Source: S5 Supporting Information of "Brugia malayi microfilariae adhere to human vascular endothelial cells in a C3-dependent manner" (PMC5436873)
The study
Brugia malayi is a nematode that causes lymphatic filariasis. Its first-stage larvae, the microfilariae (Mf), live in the host's blood, and their number in peripheral blood varies over the day. The authors co-culture Mf with human cells, mainly umbilical vein endothelial cells, and test what affects the interaction between worms and cells.

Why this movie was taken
It is part of a comparison of different adherent cell types. Here Mf were co-cultured with THP-1, a human monocytic line treated with PMA (50 ng/ml, from 48 h before the Mf were added) to differentiate it into macrophages. The medium contained 10% human serum. The culture was filmed after 24 h by phase contrast microscopy (magnification 10x). It is a single view through a round field, with no fluorescent marker. No clock or scale bar is visible in the frames supplied, and the frame interval is not stated.

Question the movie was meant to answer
How do the Mf and the THP-1 cells behave towards each other; is there contact, where on the worm, and do the worms move?

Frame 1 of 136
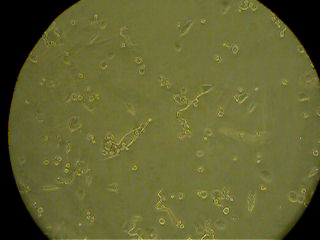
This co-culture puts a blood-dwelling larva together with the phagocytes that could clear it. *Brugia malayi* microfilariae are slender, sheathed nematodes, roughly 200 µm long, that swim by bending the body with longitudinal muscles working against pressurised internal fluid. PMA activates protein kinase C in THP-1 monocytes, which largely stop dividing, adhere and take on macrophage-like properties. A macrophage is far too small to engulf a whole worm, so the likely response is for several cells to attach to its surface. The human serum could help by supplying complement or antibody that macrophage receptors recognise, although nothing here labels either. The movie asks whether contact forms, where on the worm, and whether the worm still moves.

After 24 h together, contact appears already established. The THP-1 cells are sparse and mixed in form, some round and refractile, others flattened or elongated, consistent with uneven adhesion and spreading. Near the centre, one worm seems folded back on itself, with cells clumped at the bend or one end and others along its length; its neighbour is sharply kinked and also carries cells. Other thread-like bodies lie among cells toward the lower edge. One still cannot separate firm adhesion from chance overlap, or a held worm from a swimming one; later frames must test both.

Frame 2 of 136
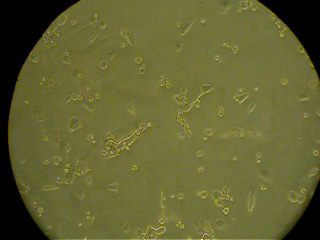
The worms are alive and bending under their own muscle while THP-1 cells stay on them. The scattered cells on the substrate hold their positions, so the changes in worm shape are not drift of the culture. In the folded central worm, the two arms draw together and the gap between them nearly closes, while the cell clump at one end barely shifts. The round body at the opposite end moves slightly with the worm; if it is a cell, this favours attachment over chance overlap. The clump probably acts as an anchor, leaving the rest of the body to flex without travelling, although one step cannot prove that.

The kinked neighbour keeps its bend and changes little. Near the lower edge, a zigzag body gives way to a straighter segment and a smooth loop, so worms there bend much more freely, though which segment belongs to which worm is unclear. The blurred band right of centre also changes shape, possibly a worm moving above the focal plane.

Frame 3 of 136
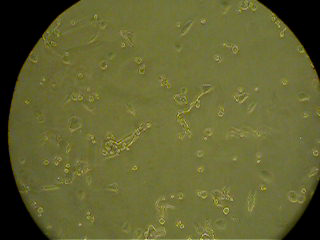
The worms differ in how much their muscles can move them, and those carrying the most cells move least. Near the lower edge, a free stretch of worm that was straight and upright has swung into a hook with a blurred arm to one side, while its lower part still seems to meet the same round THP-1 cell. The loop below it has sharpened into an angular fold. Bending this large around a point that stays put suggests an animal held locally but otherwise free to thrash, although the worm may simply be passing over that cell.

The folded central worm, by contrast, keeps its clump in place and its arms change only slightly, and the kinked neighbour is almost still. Attached cells could be stiffening or tethering these worms, but a pause or declining vigour would look the same. Right of centre, the out-of-focus band has become several wavy strands, consistent with another worm undulating without travelling far.

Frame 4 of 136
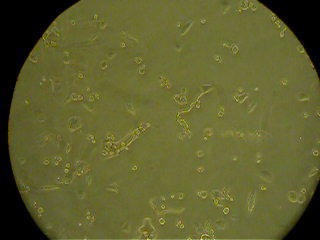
The freely bending worm near the lower edge swings again, and this weakens the idea that it was held by the round THP-1 cell beneath it. Its blurred arm now reaches further sideways, and the segment that had run down to that cell is no longer seen there, while the cell has not moved. A second round cell now stands clear where the worm's body had lain, so at least some of the earlier contact was probably overlap as the worm passed across. The folded body below has opened from an angle into a rounder loop, again showing working muscle.

The folded central worm flexes between two steadier ends: its arms separate again along the middle, while the cell clump and the opposite tip with its round body barely shift. That repeated bending without travel supports tethering by attached cells, and argues against paralysis. The kinked neighbour still hardly moves, so restraint and low vigour remain equally possible there.

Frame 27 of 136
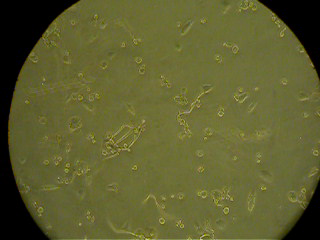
The attached THP-1 cells still restrain the central worm without stopping its muscles. Its body has bowed open into a wide frame that lasts beyond a single bend, while the cell clump stays in place. The opposite tip, however, is free: it slides out past the cells where the strands cross, swings aside and draws back by more than a cell diameter. At full reach it looks like a narrow worm end, so the round body there is probably that end out of focus, not a cell. Several strands now separate, so this could be one worm folded several times or more than one worm.

The kinked neighbour is working too. Its upper arm bows out and returns, carrying a round cell with it by most of a cell diameter, while the cells at its two ends do not move. A cell that rides with the body is probably attached, and poor vigour becomes a weaker explanation for the worm staying put.

Near the lower edge, thrashing remains vigorous, switching between long sweeps and tight hooks. One worm repeatedly swings from a cell group at the edge, a plausible tether at a different site from the round cell I first suspected.

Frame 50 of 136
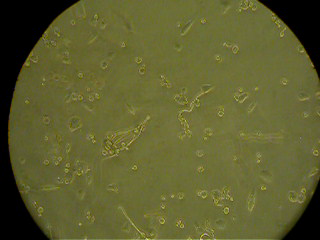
The THP-1 cells now look more convincingly like a tether for the thrashing worm at the lower edge. Its base still meets the same cell group as before, and stays there while the free end sweeps, now as a nearly straight arm. A chance crossing would be unlikely to keep the same pivot for so long. A second body beside it remains blurred and mobile, so restraint is uneven.

The central worms still flex, but the wide frame has narrowed into several strands that converge on a cell-bearing crossing. Beyond it the tip keeps reaching out, curling and drawing back. This fits bodies held at the clump and gathered at the crossing, with the end left free, and makes several worms, or one repeatedly folded, more likely than a single hairpin. The kinked neighbour bends its middle into a deeper S while the cells at its two ends hold still, so its muscle works between fixed points.

Toward the upper edge, a blurred worm's bright, beaded end folds back and then fades as the body leaves focus. The end could be small attached cells or the worm's own tip. Nothing is seen to detach, while the nearby round cell stays where it was.

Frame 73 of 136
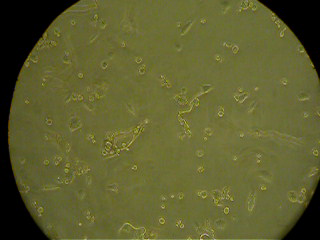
The worms remain motile but local, and their THP-1 contacts outlast many bends. In the central tangle, the strands part again around an open space: the upper span bows and flattens while the lower, cell-studded arm keeps its shape. The tip pulls in and extends again, yet the clump stays put. Attached cells probably hold or stiffen particular stretches, leaving neighbouring muscle free to bend the rest.

The kinked neighbour's middle segment straightens and sharpens again between its cell-bearing ends, and the round cell on its upper arm stays with it.

At the lower edge, the thrashing worm drops out of view, then reappears as a hook meeting the same cell group. That return favours a tether, although its hold was not visible throughout. Right of centre, the blurred worm undulates and sweeps to a new angle, and its inner end slides from one round cell to the next, about two cell diameters on. Neither cell moves, so the worm is probably swimming slowly above them, not anchored. Its parallel strands are probably the fringes of one body lying out of focus.

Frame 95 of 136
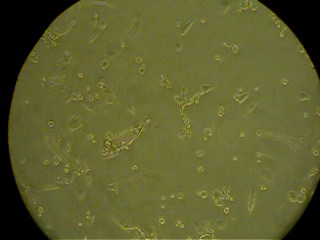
The kinked worm goes quiet and then breaks into strong bending, so its muscle was never lost. For about ten frames its upper arm lies nearly still against the neighbouring cell cluster. From frame 90 it swings away over a few frames, carrying its round cell by about a cell diameter, and its lower half turns from oblique to upright. By now the bend has shifted back toward the cluster. The cells at both ends hold throughout. The cluster may have gripped the arm and let go, or the worm simply became active again.

The central tangle throws out a loop past the cells on its lower arm, draws it in and passes a strand across the open space before narrowing again; those cells and the clump stay put. Beside the cell row to its left, several round cells come into focus where none were and shift between frames, while the row itself is fixed.

At the lower edge, the free arm coils, rises and sweeps sideways, always returning to the same cell group, which strengthens the tether. Near the upper left margin, a worm coils among clustered cells, fills the gap between them, then projects and swings through a wide angle. The cells themselves largely keep their positions.

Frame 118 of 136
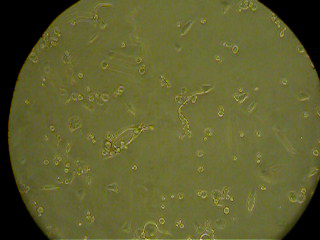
THP-1 cells are being moved by the worms as well as restraining them. Beside the row left of the central tangle, the newly arrived round cells jerk about by a cell diameter or more between frames, rearranging from a clump into a curved chain yet staying together. That is too jerky for macrophage crawling. A loose cell elsewhere in the field only drifts smoothly as it comes into focus, so these are probably stuck to a thrashing, out-of-focus worm, although fluid pushed by one is an alternative. The row's own cells do not move. At the upper left, the projecting worm has drawn back among its clustered cells.

The established contacts still hold. The central tangle opens and its tip bends outward beyond the crossing, while the clump stays anchored. The kinked worm's arm falls away from the cell cluster and returns more than once, ending in a smoother curve between its cell-bearing ends, and the lower-edge worm curls into a round loop beside the same cell group.

Right of centre, the blurred worm has travelled on and now lies clear of both round cells, which remain in place, so that contact was passing overlap.

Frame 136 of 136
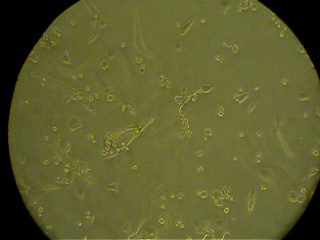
The loose group of THP-1 cells between the row and the central tangle still behaves as if attached to a worm. Its smaller cells swing together toward the tangle while the larger one lags, and a faint curved strand is briefly visible between them. At the row's other end, further round cells shift along with a blurred, worm-like band, so this is probably happening on a second worm. The row's own cells stay fixed under both, which fits cells carried on worms above the substrate. The movie does not show where these cells came from; they may never have adhered firmly to the plastic.

In the central tangle, the free tip straightens and swings while the clump stays anchored. The kinked worm flexes repeatedly between its cell-bearing ends, still carrying its round cell. At the lower edge, the loop has opened into an arm still beside the same cell group.

By the end, contact is lasting but uneven, at worm ends and along bodies, and bound worms remain motile. Restraint without killing so far is what this movie supports; head or tail preference, and the receptors involved, stay unresolved.

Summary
PMA-treated THP-1 cells, each too small to engulf a microfilaria, appear to bind its surface in groups, while the worm's muscles keep working against that hold. Contact was already established at frame 1, after 24 h of co-culture, so its formation was not filmed. No frame interval is given, so times are frame numbers.

From frames 1 to 136 the central tangle, one folded worm or several, opened and closed between a stationary cell clump and a crossing that also bore cells; beyond it the tip slid and swung freely. The kinked worm flexed from the start between two cell-bearing ends that did not move, carrying a round cell on its arm. It quietened at about frames 78 to 89, then bent strongly again. At the lower edge, a worm thrashed from the same cell group from about frame 10 to the end, dropping from view for a time around frames 60 to 70. Other worms passed over cells without staying; the one right of centre slid past two round cells and moved on. From about frame 76, small groups of cells were themselves jerked about, probably on worms. Restraint was therefore lasting but uneven, and did not abolish movement.

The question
The movie answers partly. Contact is clear: cells stay with the central tangle and the kinked worm through frames 1, 50, 95 and 136, and some ride with the bending body. They lie at worm ends and along bodies, but head cannot be told from tail, and the tangle hides where individual worms begin and end. The worms do move, mostly by local bending, while blurred worms sweep and travel more widely. Tethering by cells is the best explanation, but there is no worm-only control here. In the paper's companion movie on endothelial cells, worms also bend in place and form a lasting knot, without a visible clump of round cells on it. Staying put is therefore not peculiar to macrophages, and worms knotting together could contribute. The movie cannot show how the cells bind or whether they harm the worms; in other work human monocytes reduced survival of these larvae only over about 5 days (PMC5234842), so movement at 24 h does not exclude later killing.

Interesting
1. The kinked worm's arm lay quietly against a cell cluster before frame 89, then swung away over about three frames with its round cell, while both ends stayed fixed. A side contact may have given way, or the worm became more active. The change is clear and there is no sign of a break in the recording, but its cause is uncertain, since a similar arm swing occurred near frame 18. Continuous, higher-magnification filming with labelled cells would test this.

2. Groups of cells near the fixed row moved together, changing from clump to chain (frames 76 to 136), while the row did not move and a loose cell elsewhere only drifted smoothly. This suggests cells stuck to out-of-focus worms. I am moderately confident. They were not seen on the plastic first, so their grip on worm and plastic cannot be compared. Confocal imaging could separate adhesion from fluid drag.

3. Many cells stayed unbound although worms swept over them. Binding may require particular cell states, worm regions or longer contact. This is a guess. In other work a heat-labile serum component, with little role for complement, promoted neutrophil attachment to these larvae (PMC5234842). Tracking encounters with macrophage-marker and head or tail labels, with and without heat-inactivated serum, would test it.

